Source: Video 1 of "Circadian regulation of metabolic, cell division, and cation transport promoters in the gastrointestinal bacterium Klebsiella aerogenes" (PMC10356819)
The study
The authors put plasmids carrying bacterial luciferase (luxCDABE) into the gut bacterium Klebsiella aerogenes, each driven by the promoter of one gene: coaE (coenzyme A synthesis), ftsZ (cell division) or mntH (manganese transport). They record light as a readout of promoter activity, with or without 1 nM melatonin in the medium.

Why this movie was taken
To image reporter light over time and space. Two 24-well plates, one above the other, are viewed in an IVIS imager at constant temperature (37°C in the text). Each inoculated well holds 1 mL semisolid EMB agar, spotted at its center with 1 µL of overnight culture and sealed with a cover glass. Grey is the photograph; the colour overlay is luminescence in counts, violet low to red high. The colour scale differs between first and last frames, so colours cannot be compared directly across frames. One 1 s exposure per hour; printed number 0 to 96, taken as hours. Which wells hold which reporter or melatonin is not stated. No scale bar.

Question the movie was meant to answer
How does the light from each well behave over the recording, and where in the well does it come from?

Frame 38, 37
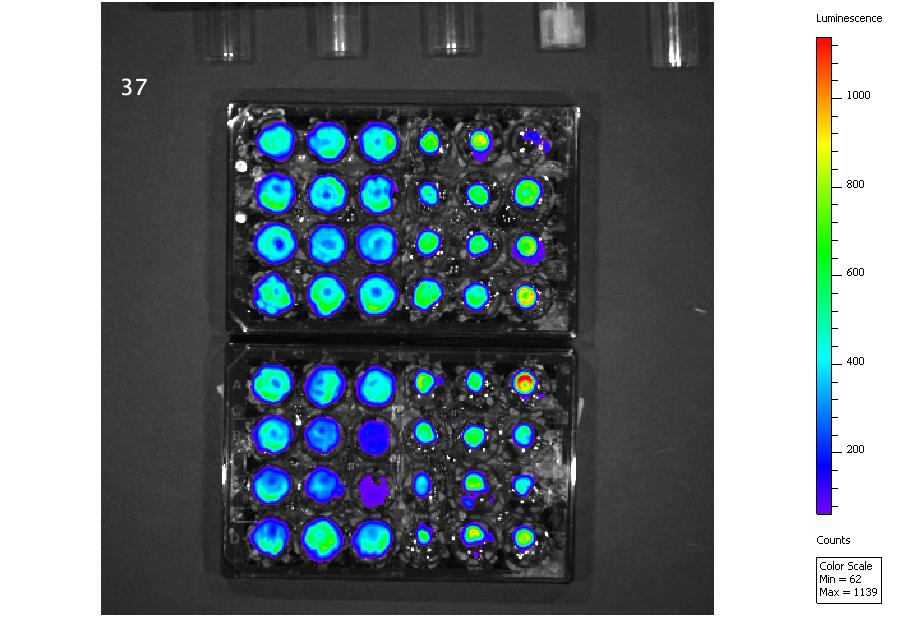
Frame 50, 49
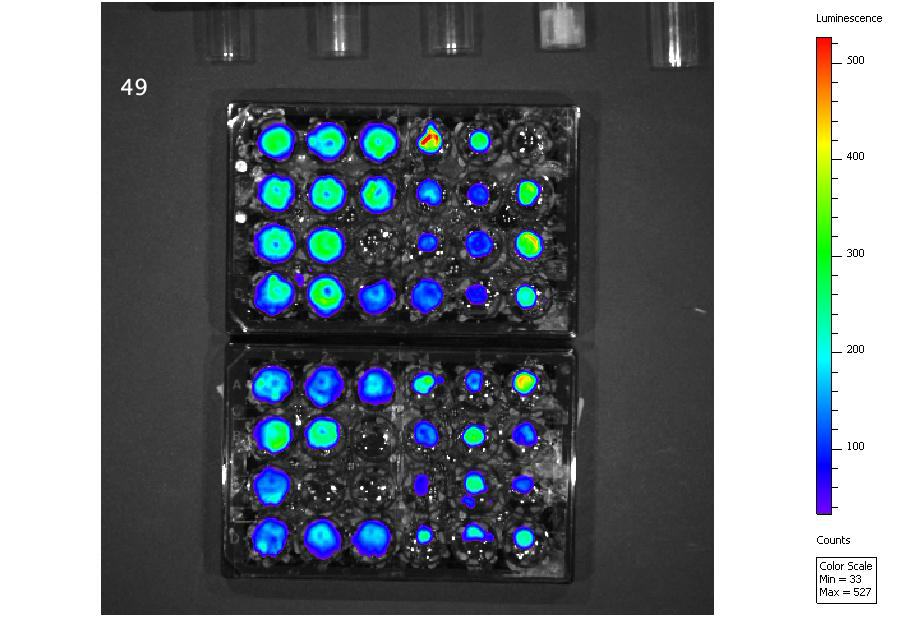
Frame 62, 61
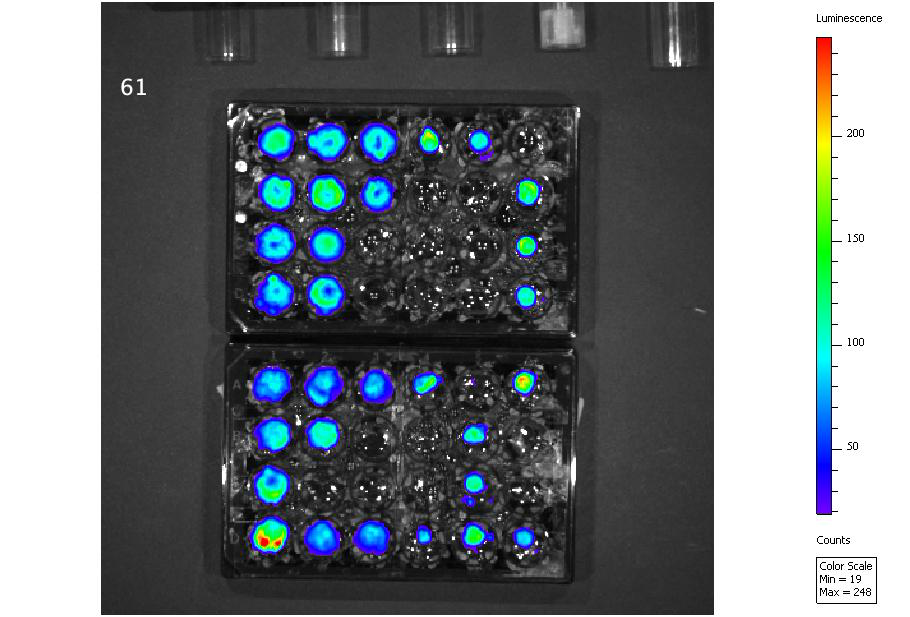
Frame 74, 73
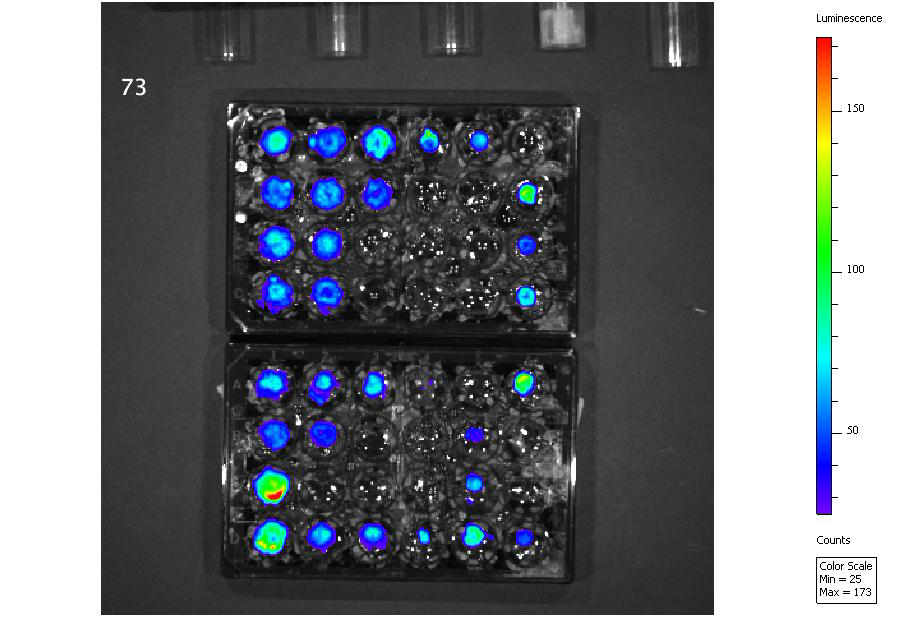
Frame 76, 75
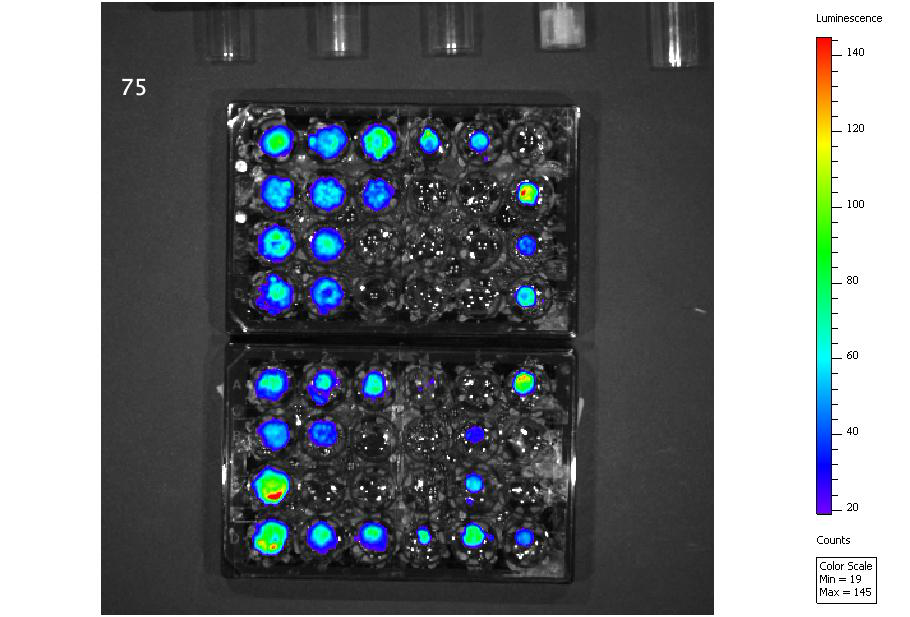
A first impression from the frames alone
Glowing area swells slowly, then halves within an hour; in B6 this happens at about 15 h spacing. Seen: B6 halves its footprint at clock 40, 55 and 70 with almost unchanged peak; C6 does so at 25 and 61 (clear between frames 61 and 62), A4 at 30, C5 at 31 and A3 at 87. Just before one such drop, C6 has a straight-sided, angular bright edge (frame 55). Known: cells cannot retreat or be cleared that fast at constant core brightness. Inference: this looks like a relaxation cycle, probably condensate or expelled liquid that builds up, spreads light, then breaks or drains. Gas build-up and venting from fermentation is a biological variant. Two equal intervals in one well may be chance, but such a cycle could put a false multi-hour period into a rhythm study at constant temperature.

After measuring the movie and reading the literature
Glowing patches swell, then halve within an hour
In 12 of 48 sealed wells of glowing gut bacteria the bright patch, often after hours of swelling, shrank by a third or more within an hour with little loss of peak brightness, most likely because liquid under the cover distorted the view, although no liquid was imaged.

Two tests that would settle the cause cannot be run: the photograph was taken only twice, so no picture shows liquid around later events, and there is no steady light under a covered gel. The test run in their place came out only partly in favour.

What is seen is clear. Each colony glows through a sealed cover glass for four days. In 12 of 48 wells the glowing patch collapses by at least 28% in area between two hourly exposures while peak brightness changes little; 15 such events met strict criteria, against one mirror-image jump. In upper well B6 it happens at clock 40, 55 and 70, with area at 0.52-0.59, total light at 0.44-0.57 and peak at 0.90-0.99. The first reader missed that total light falls too. Between B6 collapses the patch grows while peak fades to about 0.4 and total only to about 0.7-0.8.

A liquid lens under the greased glass explains this economically, since a lens changes image size and total light together at constant surface brightness. Rescaling the earlier image beats removing a halo in 15 of 15 strict events, narrowly in one, and in B6 and C6 total light follows the square of the scale. The glass was sealed over wet agar, and the second photograph shows droplet-like glints. But rescaled images from other wells fit almost as well: the own well wins 96 of 141 comparisons and none of ten in D6. Colony texture does not clearly follow the rescaling. So the fit shows a round patch shrinking at near-constant brightness; it does not prove demagnification. I put changing liquid optics at 0.65 and leave abrupt darkening of the colony rim at 0.15.

The 15 h spacing is two intervals in one well. C6 gives 36 h, one C6 event coincides with the plate being moved, and lower C2 rebounds, so I claim no common cycle.

For measurement, with circles of my own size modelled on Supplementary Figure S1, peripheral regions fall to a median of 0.43 (58 values, 2 above 0.9), while the centre's median is 0.96 over 15 events. The centre is not fully protected: its lower quartile is 0.72 and its minimum 0.61. The peripheral median runs from 0.30 to 0.63 with circle choice. Whether this alters the published 22-28 h periods is unknown; my null tests were inconclusive.

The passages read and all five figures do not report it. Lid condensation is a known nuisance. I score it as a probable artefact, useful as a warning.

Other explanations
1. Real biology: rim cells go dark through oxygen loss, flooding or clearing: about 0.15. Raised after a check, because a plain shrinking disc fits almost as well. Against: must act on all sides within an hour, then recover over about 15 h in B6. Not excluded.
2. Fermentation gas inflating and venting: about 0.09. Simple inflation should conserve total light and raise brightness on deflation; total roughly halves at near-constant peak. Assumes light output itself does not change. Gas breaking a droplet is untested.
3. Sudden loss of a halo or scattering layer over an unchanged core: about 0.06. Worse than rescaling in 15 of 15 strict events, but close in A3 (0.876 vs 0.904), C4 (0.918 vs 0.956) and lower C2 (0.669 vs 0.689).
4. Display or encoding: about 0.02. Steps persist at a common threshold, other wells do not step in the same frame, and B6 clock 70 has floor 19 in both frames.
5. Plate handling: explains at most 1 of 15, C6 at clock 25: about 0.03 overall.
A true 15 h cycle is a separate question: two intervals in 1 of 12 wells; chance or one well's refill time is likelier.

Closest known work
Nearest opened: PMC5738739 (MOCHA colony chamber), passages read: incubating agar plates causes undesirable condensation on the lid, and glass is used to avoid it. Same: condensate between colony and camera as a known problem. Left as new: sawtooth area and total light of luminescent colonies with larger effects at the periphery; the link to condensate is inferred.
PMC4709092, passages opened: same greased 40 mm cover glass, one photomultiplier count per dish, no footprint; no condensation mention returned.
PMC5755584, passages opened: sealing and objective fogging in long luciferase imaging; no droplet lens.
PMC8596129, listing only: condensation as a cycle of droplet nucleation, growth and departure.
PMC12235419, listing only: constitutive luciferase can show a circadian light rhythm; another route to a rhythm not due to a circadian promoter.
Eight searches returned no report of this pattern.

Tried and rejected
Display floor as cause: rejected. Halo loss: worse in 15 of 15 strict events, three of them closely. Mask model: worse in 14 of 14 tested.
Specificity of rescaling: weak; own well beats others in 96 of 141. Fading wells are a partial control: seven late shrinkages fit rescaling poorly or no better than halo (R2 0.52-0.92).
Interior texture: inconclusive. Photographs: only two stills.
Rhythm effect: inconclusive. B6 peripheral linear traces peak at 13-19 h, log traces at 14-23 h; removing steps alone did not restore a common period. A rhythm-free decay with two random halvings peaks at 20-28 h in 43% of 500 runs in an 8-36 h search, but bare decay also peaks near 28 h.
ROI choice: six radius/offset pairs give peripheral medians 0.30-0.63 and central medians 0.96-0.97; direction robust, size not. Gas-in-agar search: nothing relevant.

